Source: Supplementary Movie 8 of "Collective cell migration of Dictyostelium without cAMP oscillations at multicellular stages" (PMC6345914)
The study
The authors image cytosolic cAMP in living cells of the social amoeba Dictyostelium discoideum through its development after starvation, and ask how cAMP signalling relates to collective cell movement at each stage.

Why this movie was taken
It follows a mutant, acaA-null, that lacks the adenylyl cyclase ACA, the enzyme that makes cAMP in response to external cAMP. Starved cells were given external cAMP pulses in buffer (30 nM every 6 min for 4 h, then 30 µM every 60 min for more than 12 h), which gathered them into clumps. The pulses were then stopped, and the cells were washed and placed on 2% water agar. All cells carry the cAMP indicator Flamindo2 (green), which gets dimmer when cytosolic cAMP rises. Left: DIC (transmitted light). Right: Flamindo2 fluorescence, confocal, shown in the matching figure as a projection of a Z-stack. One frame per minute for 6 h; the printed clock reads hours:minutes. Scale bar 100 µm.

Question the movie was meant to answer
What do clumps of these mutant cells do on agar once the cAMP pulses have stopped, and does their Flamindo2 signal change over time, and if so how?

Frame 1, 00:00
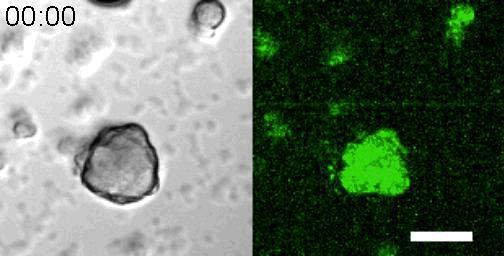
Starved Dictyostelium cells normally coordinate through relayed cAMP: external cAMP binds the receptor cAR1, ACA makes more cAMP, part of it is secreted to excite neighbours, and phosphodiesterases clear it so that the cycle can repeat. The resulting waves guide chemotaxis into mounds, where cells differentiate into prestalk and prespore types, and a tip then leads the slug. These acaA-null cells lack that relay enzyme. The external pulses stood in for it, inducing developmental genes, including those for adhesion proteins, and letting the cells clump. Other cyclases remain (ACR, and ACG mainly in prespore cells and spores), so cAMP need not be absent. With pulsing stopped, the test is whether a clump can still organise, shape a tip or move, and whether its cytosolic cAMP varies.

At the start, the cells hold together in a compact clump about 120 µm across, with a sharp, slightly angular margin and no tip or elongated slug axis; smaller clumps lie apart nearby. Flamindo2 is bright throughout the large clump, with no clear dim zone of raised cAMP. That fits low cAMP, but thickness, expression level and near-saturated signal also affect brightness, and one frame cannot reveal oscillations. Adhesion has evidently outlasted the wash; whether coordination has too is still open.

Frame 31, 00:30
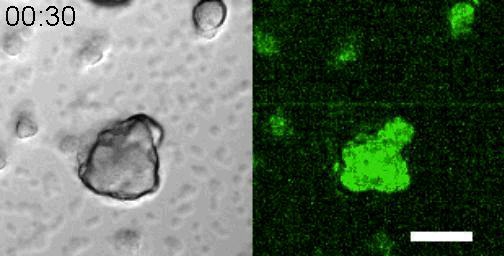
The clump has begun to break its symmetry: cells at one corner push out together as a rounded lobe, so collective movement can start without ACA and after the external pulses have stopped. The corner sharpens over the first 10 minutes, stands out as a lobe by 15 to 20, then swings sideways and becomes set off by a notch. Its front advances only about 25–30 µm in half an hour, while the rest of the clump stays almost in place. The lobe is probably an early tip, made by adhesive cells moving as a group after the pulses induced prestalk differentiation; shape alone cannot exclude a passive bulge or a smaller aggregate loosening from the mass.

Flamindo2 stays bright in both lobe and body, with no dim band travelling between them, so no large cAMP rise is evident. The lobe looks slightly dimmer and grainier, but it may simply be thinner, and near-saturated signal in the body could hide modest changes.

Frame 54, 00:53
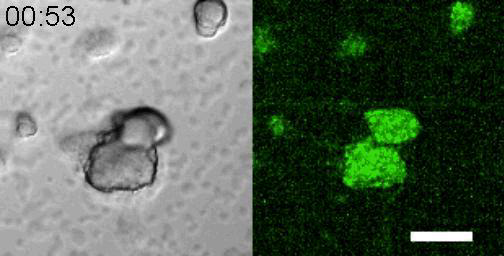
The lobe is growing into a cell mass of its own while the parent clump shrinks, so cells are probably moving from body to lobe as a cohesive group. Between 00:30 and 00:53 it widens from about 55 to 90 µm, while its front gains only about 10 µm; most growth is toward its rear, as if cells are feeding in there. Its smooth, blurred, refractile dome suggests that it rises off the agar, perhaps as a tip or young slug. A passive bulge now seems less likely, but the deepening cleft, visible from about 00:42, leaves open that the clump is splitting in two. The masses still touch or overlap in DIC.

Flamindo2 in the body gradually turns from nearly solid to grainy, approaching the lobe's texture. This could mean slightly higher cAMP, but cell loss, thinning, bleaching or focus drift would look the same. No dim band travels through either mass, so organised movement continues without visible cAMP waves.

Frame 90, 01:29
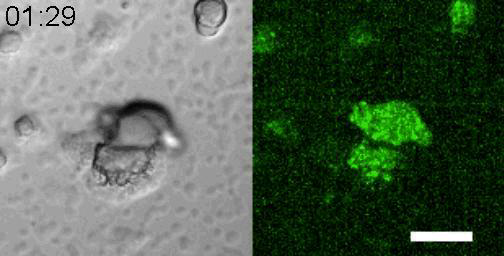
The upper mass is now shaping itself into an elongated body with distinct ends while the parent clump empties. Its cells lengthen it from about 90 to 130 µm: a tapered, refractile end, visible from about 01:11, extends roughly 20 µm, and the opposite end reaches out a similar distance into a knob by 01:23. This looks like early slug or tip formation, probably led by prestalk-like cells, but with both ends extending it has not clearly begun to migrate. Meanwhile the parent's margin retracts and breaks into individual rounded cells, leaving a faint fringe on the agar. Its shrinkage as the upper mass grows supports cell transfer, though some cells may simply be loosening or left behind.

Flamindo2 dims gradually, most in the thinning parent, with no visible travelling band. Some separate small clumps fade too, so bleaching or focus loss may contribute; a slow cAMP rise remains possible. Collective shaping thus continues without evident waves.

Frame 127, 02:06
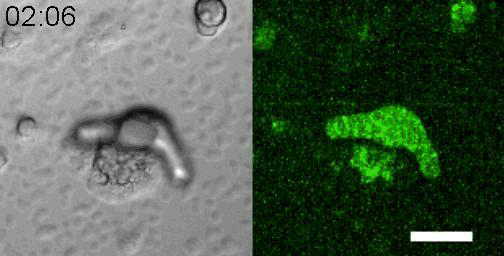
The upper mass is remodelling into two opposed finger-like arms, so its cells still organise collectively about two hours after the wash. One arm advances steadily, by roughly 40 µm. The tapered end starts slowly, speeds up after about 01:41 and gains about 55 µm, curving past the parent clump. As the arms lengthen, the central dome narrows, while the parent's remaining cells stay behind as a loose patch. Elongation therefore probably draws mainly on cells already in the upper mass, packing and crawling along its axis, rather than continued transfer from the parent.

Each arm resembles a tip, but one could be the rear of a young slug. If both are tips, neither yet dominates; in wild-type aggregates, one tip normally suppresses others.

Flamindo2 stays bright along both arms and the centre, with no travelling dim band and no clear further dimming, which weakens the idea of a slow cAMP rise. Cell contacts and adhesion could be coordinating the movement instead, though small or rapid cAMP changes could go undetected.

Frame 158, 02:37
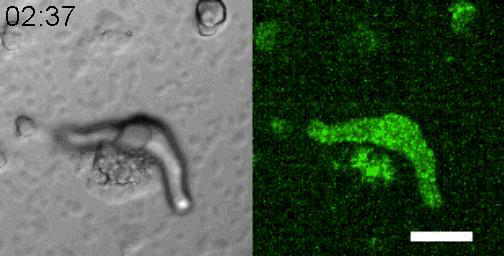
The cells are still stretching the mass along its own axis from both ends, but the arms are becoming unequal. The arm curving past the old parent clump advances steadily, by about 50 µm in half an hour, and keeps its bright refractile tip. The opposite arm gains about 30 µm, mostly before 02:27, then nearly stops, thinning behind a small knob as its end blurs in DIC. The first may be becoming the leading tip and the second a trailing tail, though a tip lifting off the agar would also blur. The central hump narrows slightly but stays in place, so cells are probably still moving from it into the arms, and the whole has not yet migrated as a slug. The residual patch barely changes, so it contributes little.

Flamindo2 stays bright throughout, with no dim band seen to progress; brief crosswise stripes in the arms do not persist and may be scan or motion effects. Extension therefore continues without detectable cAMP waves.

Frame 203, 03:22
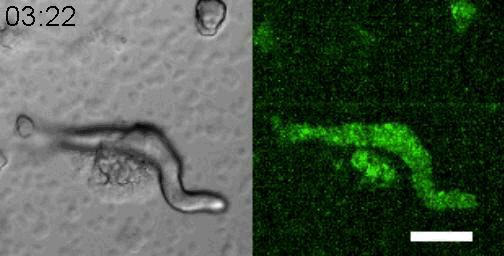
The cells are still pulling the mass out from both ends, so neither arm has settled into the role of a slug's tail. The arm with the refractile tip turns sharply between about 02:44 and 02:52, then advances along its new heading at a fairly steady pace, gaining roughly 70 µm in all. Its older part keeps the original bend, so the cells at the tip probably choose direction while those behind follow. The opposite arm, which I suggested was becoming a trailing tail, resumes extension and gains about 45 µm toward a small neighbouring clump. Its end blurs further in DIC, so it may be lifting off the agar. The central dome flattens into the shaft, supporting supply from the centre to both arms, while the residual patch stays behind.

Flamindo2 becomes slightly dimmer and grainier, which thinning or bleaching could explain. A faint crosswise gap at the arm–centre junction stays put, as a fold or cell boundary would, rather than travelling like a cAMP wave. Steering thus continues without detectable waves.

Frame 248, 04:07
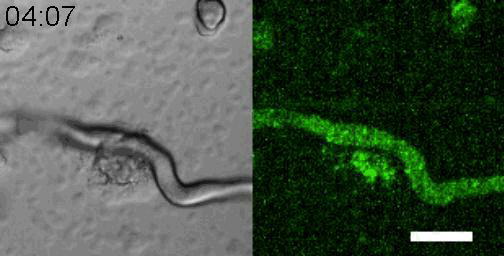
The mutant cells keep drawing the mass out from both ends into a long cord, still without travelling as one slug. The arm with the refractile tip holds its heading and gains about 35 µm by 03:44, leaving the field by 03:52; its older bends stay in nearly the same place. The opposite arm changes little until about 03:44, then Flamindo2 signal reaches the field edge by 03:52. That jump is too abrupt for steady crawling, so a raised end probably came down into the imaged depth, supporting lift-off. By 04:07 it obscures the neighbouring clump, though contact or fusion cannot be judged.

Meanwhile, the centre narrows and its upper curve flattens, as expected if cells move outward or the two ends pull on cohesive tissue. The residual patch remains outside this movement.

Flamindo2 remains grainy but broadly uniform, with no dim band progressing along the cord. Sustained extension therefore does not visibly depend on relayed cAMP waves, although low or steady cAMP could still contribute. Both tips are now out of view, so signalling there cannot be assessed.

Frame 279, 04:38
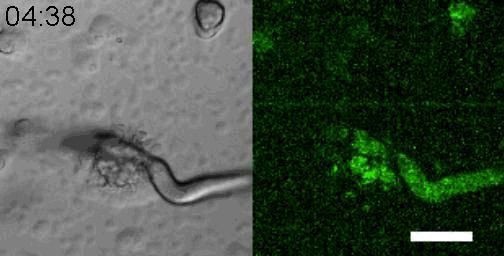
The cells that pulled in opposite directions now seem to be parting, so the cord is breaking into two groups rather than becoming one slug. In Flamindo2, a gap opens by 04:22 where the advancing arm meets the centre and widens from roughly 10 to 25 µm, mainly because the central cells thin out and the arm's rear draws back slightly. That arm stays smooth and compact. The centre frays into rounded cells and a ragged fringe beside the old patch, as the parent did, so cells there are probably being drawn away or shed. DIC still shows faint outlines across the gap, so full separation is not certain.

The opposite arm loses its signal abruptly between 04:12 and 04:17, then more slowly toward the centre. Its deepening blurred shadow suggests lift-off, perhaps with withdrawal. The small neighbouring clump reappears, which argues against fusion.

A cAMP wave would travel; this gap stays put, and the remaining arm keeps a uniform signal.

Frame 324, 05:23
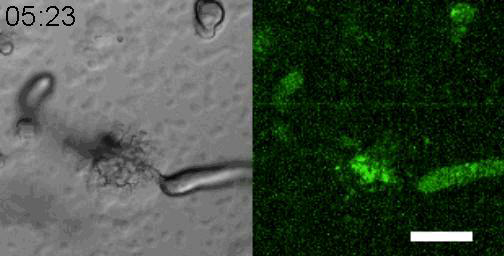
The cord has now parted into two bodies, and one of them brings up its rear as a slug does, so the mutant cells can do more than stretch. The arm that first steered past the parent clump finally hauls in its back end, which draws round the old bend by roughly 60 µm and rounds off while its cells stay tightly packed. Its front is out of view, so whether the whole body travels cannot be judged. Only a thin strand, probably slime sheath or straggling cells, still reaches the old site in DIC.

The opposite arm re-enters the field from about 05:00. It curls into a refractile finger beyond the small clump by 05:23, and its Flamindo2 signal returns as it comes back into the imaged depth. A raised tip that bent over and came down would explain this, and the shadow still running back to the centre fits, but a separate slug is possible.

The centre has nearly emptied, leaving loose cells that stay bright in Flamindo2, so their dispersal comes with no visible cAMP rise. No dim band travels along the arm that is hauling in its rear; its bright specks do not persist.

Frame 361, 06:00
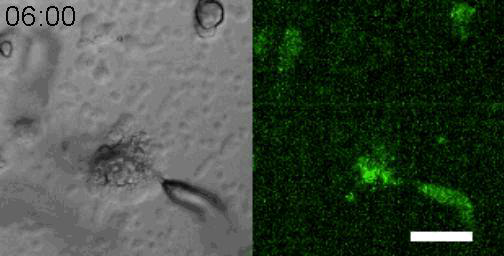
The raised body slips suddenly and then stretches again, while the body past the old parent clump mostly swings with its rear held, so neither clearly travels as a crawling slug here. Between 05:25 and 05:26 the dark raised mass at the old centre jumps onto the loose patch, and in the same minute the finger shifts back by about 15–20 µm and its outline blurs. Parts that jump together are probably still one standing structure, which favours the finger being the opposite arm rather than a separate slug. Loss of grip or sagging would explain the jump; it is too abrupt for the slow advance seen so far. The finger then extends past its old position, ending about 65 µm farther from the small clump and still blurred in DIC, consistent with lift-off.

The other body stays joined to the shed cells by a thin strand. Its shaft pivots about 40°, mainly between 05:34 and 05:47, and its far end bends back into view. So fast a turn of the whole shaft suggests a raised front swinging or sagging. The rear tapers, perhaps as cells shift forward or the strand pulls.

The loose patch loses about a third of its Flamindo2 signal in the minute of the slip, on the side the dark mass now covers, so masking explains this better than cAMP; the uncovered cells stay bright. The finger dims from about 05:41 and then fluctuates, as tissue shifting in depth would. No dim band travels along either body. Over six hours, the mutant clump elongated, steered and split without detectable cAMP waves, though low, steady or rapid signalling is not excluded.

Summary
In wild-type Dictyostelium, ACA-driven cAMP relay gathers starving cells. Here external pulses replaced it, leaving adhesive clumps presumably already expressing developmental genes. After the pulses stopped, the main clump's cells still moved collectively. A lobe emerged by 00:15–00:20 and grew as the parent shrank, probably by cell transfer. By 01:29 it was elongating, and by 02:37 cells extended it as two opposed arms while a loose patch stayed behind. One arm turned sharply at 02:44–02:52, its older part keeping the bend, as if tip cells steered and others followed. From 04:22 the Flamindo2 signal parted between this arm and the thinning centre; by 05:23 its rear had advanced about 60 µm. A second finger lay on the other side. At 05:26 it and the raised mass at the old centre jumped within the same minute, so it is probably the opposite arm, still linked and standing off the agar. By 06:00 the first body had pivoted, still tethered to shed cells. Adhesion, motility and perhaps prestalk-like tips could explain this; none was tested directly. In other work, Dictyostelium cells that cannot chemotax still move as a group by following the cell they touch, helped by the adhesion protein TgrB1 (PMC7213982), so contact guidance is a plausible substitute.

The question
The main clump formed finger-like, slug-like bodies, which extended, steered and separated without further pulses (01:29, 02:37, 04:38, 06:00). Flamindo2 changed slowly and did not oscillate. Between 00:45 and 01:29 the emptying parent dimmed by more than a third and the lobe growing from it by only about a tenth; a neighbouring clump that stayed rounded dimmed too, so thinning and imaging explain much of this. The cord then dimmed gradually as it narrowed, with local fading where parts left the imaged depth or were covered. No repeated whole-body dimming or travelling dim band appeared. The study's wild-type mounds, sampled once a minute, show neighbouring regions dimming together every 3.5–5.5 minutes; the same analysis finds no such rhythm here, although travelling changes of about 5% added to the 01:00–04:00 signal are clearly recovered. The wild-type rhythm also disappears late in its own movie as the mound elongates. Lack of waves in elongated mutant bodies therefore resembles late wild type and is not in itself a mutant defect. Whether waves stop in wild-type slugs is disputed (lost at slug onset, PMC9300675; still present, PMC6478855). The movie answers the movement question clearly for this clump. It argues against large minute-scale cAMP waves, but early near-saturation, smaller or faster changes, and a slow or steady cAMP level remain open. Sustained slug migration is only partly shown.

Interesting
First, two opposed ends extended for hours (02:06–04:07) before the mass divided. Without ACA, one tip may fail to suppress another; caffeine, which induces extra tips in wild-type slugs, also lowers acaA expression (PMC3488011). I am moderately sure of the two ends, unsure of their identity; prestalk markers and matched wild-type clumps, or grafted wild-type tips, would test this.

Second, some cells stayed as a loose, Flamindo2-bright patch. They may adhere less or differ in cell type, or simply have been stripped off mechanically. Retention is clear, the cause is not; cell-type and adhesion reporters with single-cell tracking would help.

Third, a smaller neighbouring clump, partly cut off by the field edge, stayed rounded for six hours; its cells drew back from one side, leaving a thin outlined pocket, but sent out no lobe. A minimum cell number may be needed to form a tip, but its cells could be unhealthy or less developed. I am sure no finger formed in the part in view, but size dependence is a guess from one example. Plating many clumps of measured size, with viability and developmental markers, would test it.

